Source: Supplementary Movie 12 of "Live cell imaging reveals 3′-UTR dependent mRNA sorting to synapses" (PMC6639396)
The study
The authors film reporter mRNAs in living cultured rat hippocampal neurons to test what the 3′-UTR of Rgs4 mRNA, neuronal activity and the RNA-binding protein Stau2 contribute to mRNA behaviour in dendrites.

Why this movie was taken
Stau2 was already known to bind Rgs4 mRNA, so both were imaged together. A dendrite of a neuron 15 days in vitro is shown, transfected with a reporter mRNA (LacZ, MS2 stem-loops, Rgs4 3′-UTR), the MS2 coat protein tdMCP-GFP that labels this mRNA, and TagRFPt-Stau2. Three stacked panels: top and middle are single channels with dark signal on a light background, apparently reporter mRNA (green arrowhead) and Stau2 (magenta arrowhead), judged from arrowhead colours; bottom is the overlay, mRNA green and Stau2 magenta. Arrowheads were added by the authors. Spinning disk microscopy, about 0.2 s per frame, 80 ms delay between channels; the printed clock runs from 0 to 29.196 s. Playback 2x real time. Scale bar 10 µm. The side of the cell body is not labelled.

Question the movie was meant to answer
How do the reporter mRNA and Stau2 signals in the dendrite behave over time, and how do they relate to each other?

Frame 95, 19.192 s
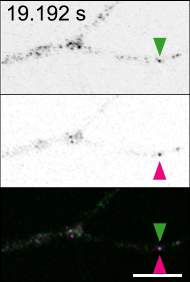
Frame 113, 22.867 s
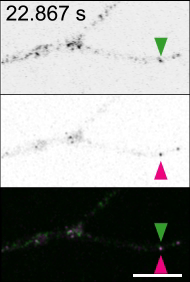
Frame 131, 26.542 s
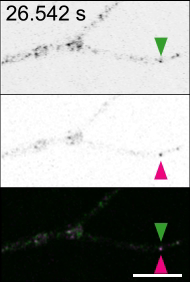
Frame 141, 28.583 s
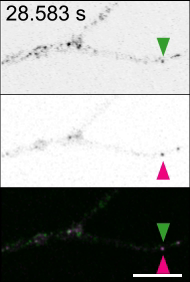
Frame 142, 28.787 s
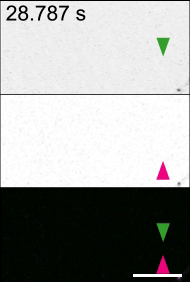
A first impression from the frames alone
A faint mRNA particle without visible Stau2 runs fast toward the branch point. Seen, as recorded in the earlier notes at full frame rate: a weak mRNA punctum leaves a resting group at about 21.6 s and covers about 5 µm by about 24 s, near 2 µm/s, with no travelling Stau2 signal. It is faster than the Stau2-rich granule ever is in a sustained run. Inference: there may be two classes of moving Rgs4 reporter particle, and the Stau2-poor one may use another motor or carry less load. Unlabelled endogenous Stau2, or fewer Stau2 molecules than can be detected, remains possible.

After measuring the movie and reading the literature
MRNA particle runs without visible Staufen2 partner
One faint reporter mRNA particle really does break away and run about 5 µm along the dendrite with no detectable tagged Staufen2, but the authors' own kymograph shows it, its speed is ordinary, and about half of such particles were later reported to lack Staufen2.

Neuronal mRNAs travel in particles of varied composition. The first reader noticed that, while the authors' marked granule rested, a faint reporter mRNA particle ran toward the branch point apparently without Stau2, and suggested two classes of moving particle.

What could not be tested comes first: no motor, load or untagged Stau2 is visible, and each movie has one Stau2-rich granule, so speed cannot be compared statistically.

The run is real, one event in one dendrite. A punctum that had rested since the first frame leaves at about frame 107, passes a resting neighbour and travels about 5 µm; its old site is then empty. Over frames 109-117 it moves at about 2.1 µm/s. Its mRNA signal is 17 null standard deviations above the same path moved in time, while Stau2 is at its null (z = -0.9). Injecting the marked granule's Stau2 spot at 3% of its brightness was detected in 24 of 25 trials; an equal Stau2 share would be 27%. A search for straight runs in both directions finds it in the mRNA channel and not in the Stau2 channel.

The proposed meaning is weaker. Here the marked granule is slower, 1.1 µm/s on average. In the other Stau2 movie, of seven Stau2-low runs, four are slower than the Stau2-rich granule (2.43 µm/s), one about equal and two faster; two of the seven carry weak Stau2. Against my reading, four of the six runs without detectable Stau2 exceed their own movie's granule, one only marginally. But the paper's average is 3.2 ± 1.3 µm/s, and 2.9 ± 1.2 after Stau2 knockdown, so the runner's speed is ordinary and the larger sample shows no Stau2 effect on speed.

The source paper already plots the event: Fig. 6a is the kymograph of this movie, and the thin diagonal is in the mRNA and overlay panels but not in the Stau2 panel. The text does not comment on it, and Supplementary Fig. 9 does not treat it. A later paper from the same laboratory found tagged Stau2 in 48% of Rgs4 reporter particles, so about half lack it, without examining motion.

A link with direction was considered: seven of eight Stau2-low runs go left and both long Stau2-rich runs go right. Yet one Stau2-rich granule also moves left for about 1.6 µm, the rightward runs were chosen by the authors, and the soma side is inferred in one movie and unknown in the other. I judge the finding true, ordinary, and visible in the paper.

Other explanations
1. Two kinetic classes, Stau2-poor faster or on another motor (about 7%). FOR: 2.1 against 1.1 µm/s here; Movie 13 runs D (3.13) and E (2.88) exceed 2.43. AGAINST: 4 of 7 Movie 13 Stau2-low runs are slower, including run A of equal mRNA brightness (498 against 478; Stau2 70 against 370; 1.87 µm/s); Stau2 knockdown leaves speed unchanged. Motor: not testable here.
2. Stau2 present but unlabelled or very dim. Compatible with the best explanation; cannot be excluded, since endogenous Stau2 is invisible. AGAINST a proportionate tagged share: a check.
3. Flickering puncta linked by chance (under 1%): continuous track, emptied origin, z = 17, recovered by the blind search.
4. Channel delay or display clipping hiding Stau2 (about 2%): shifts and injection negative for this; the authors' Stau2 kymograph is blank there too.
5. tdMCP-GFP aggregate or vesicle rather than mRNA (about 5%): not testable without smFISH in this cell; Fig. 1b shows GFP spots overlapping MS2 FISH in general.

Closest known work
PMC6639396 (source, opened in passages): plots this event in Fig. 6a and reports speed with and without Stau2; does not comment on the run.
PMC8657808 (nearest other paper, opened in passages): same laboratory, Rgs4 MS2 reporter and tagRFP-Stau2; 48 ± 3% of Rgs4 full-length particles contain Stau2, so about half do not. Differs: static z-stacks, no tracking, speed or direction. What is left as new is only that such a particle is seen moving, which Fig. 6a already shows.
PMC11275876 and PMC2893162 (abstract openings only): dendritic RNP heterogeneity; composition of Stau2 particles. No Stau2-split motion in what I read.

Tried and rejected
Faster because Stau2-poor: not supported (4 of 7 slower in Movie 13; knockdown speeds unchanged), though 2 of 7 were clearly faster. Chance linking: rejected. Delay or display floor hiding Stau2: rejected. Direction set by Stau2: weakened by the granule's reversal. A short rightward mRNA movement in Movie 12, frames 18-25, about 1.1 µm, is below the paper's 1.5 µm cut and was not counted. The weak Stau2 in runs A and F could be real or bleed-through; no single-label control exists. Soma side in Movie 13 from shaft width: inconclusive. A check path replaced by; the first run-search script failed and was rerun, where runs A, B, C and D of Movie 13 were recovered in mRNA and not in Stau2, and the shorter E was not among the 12 best.

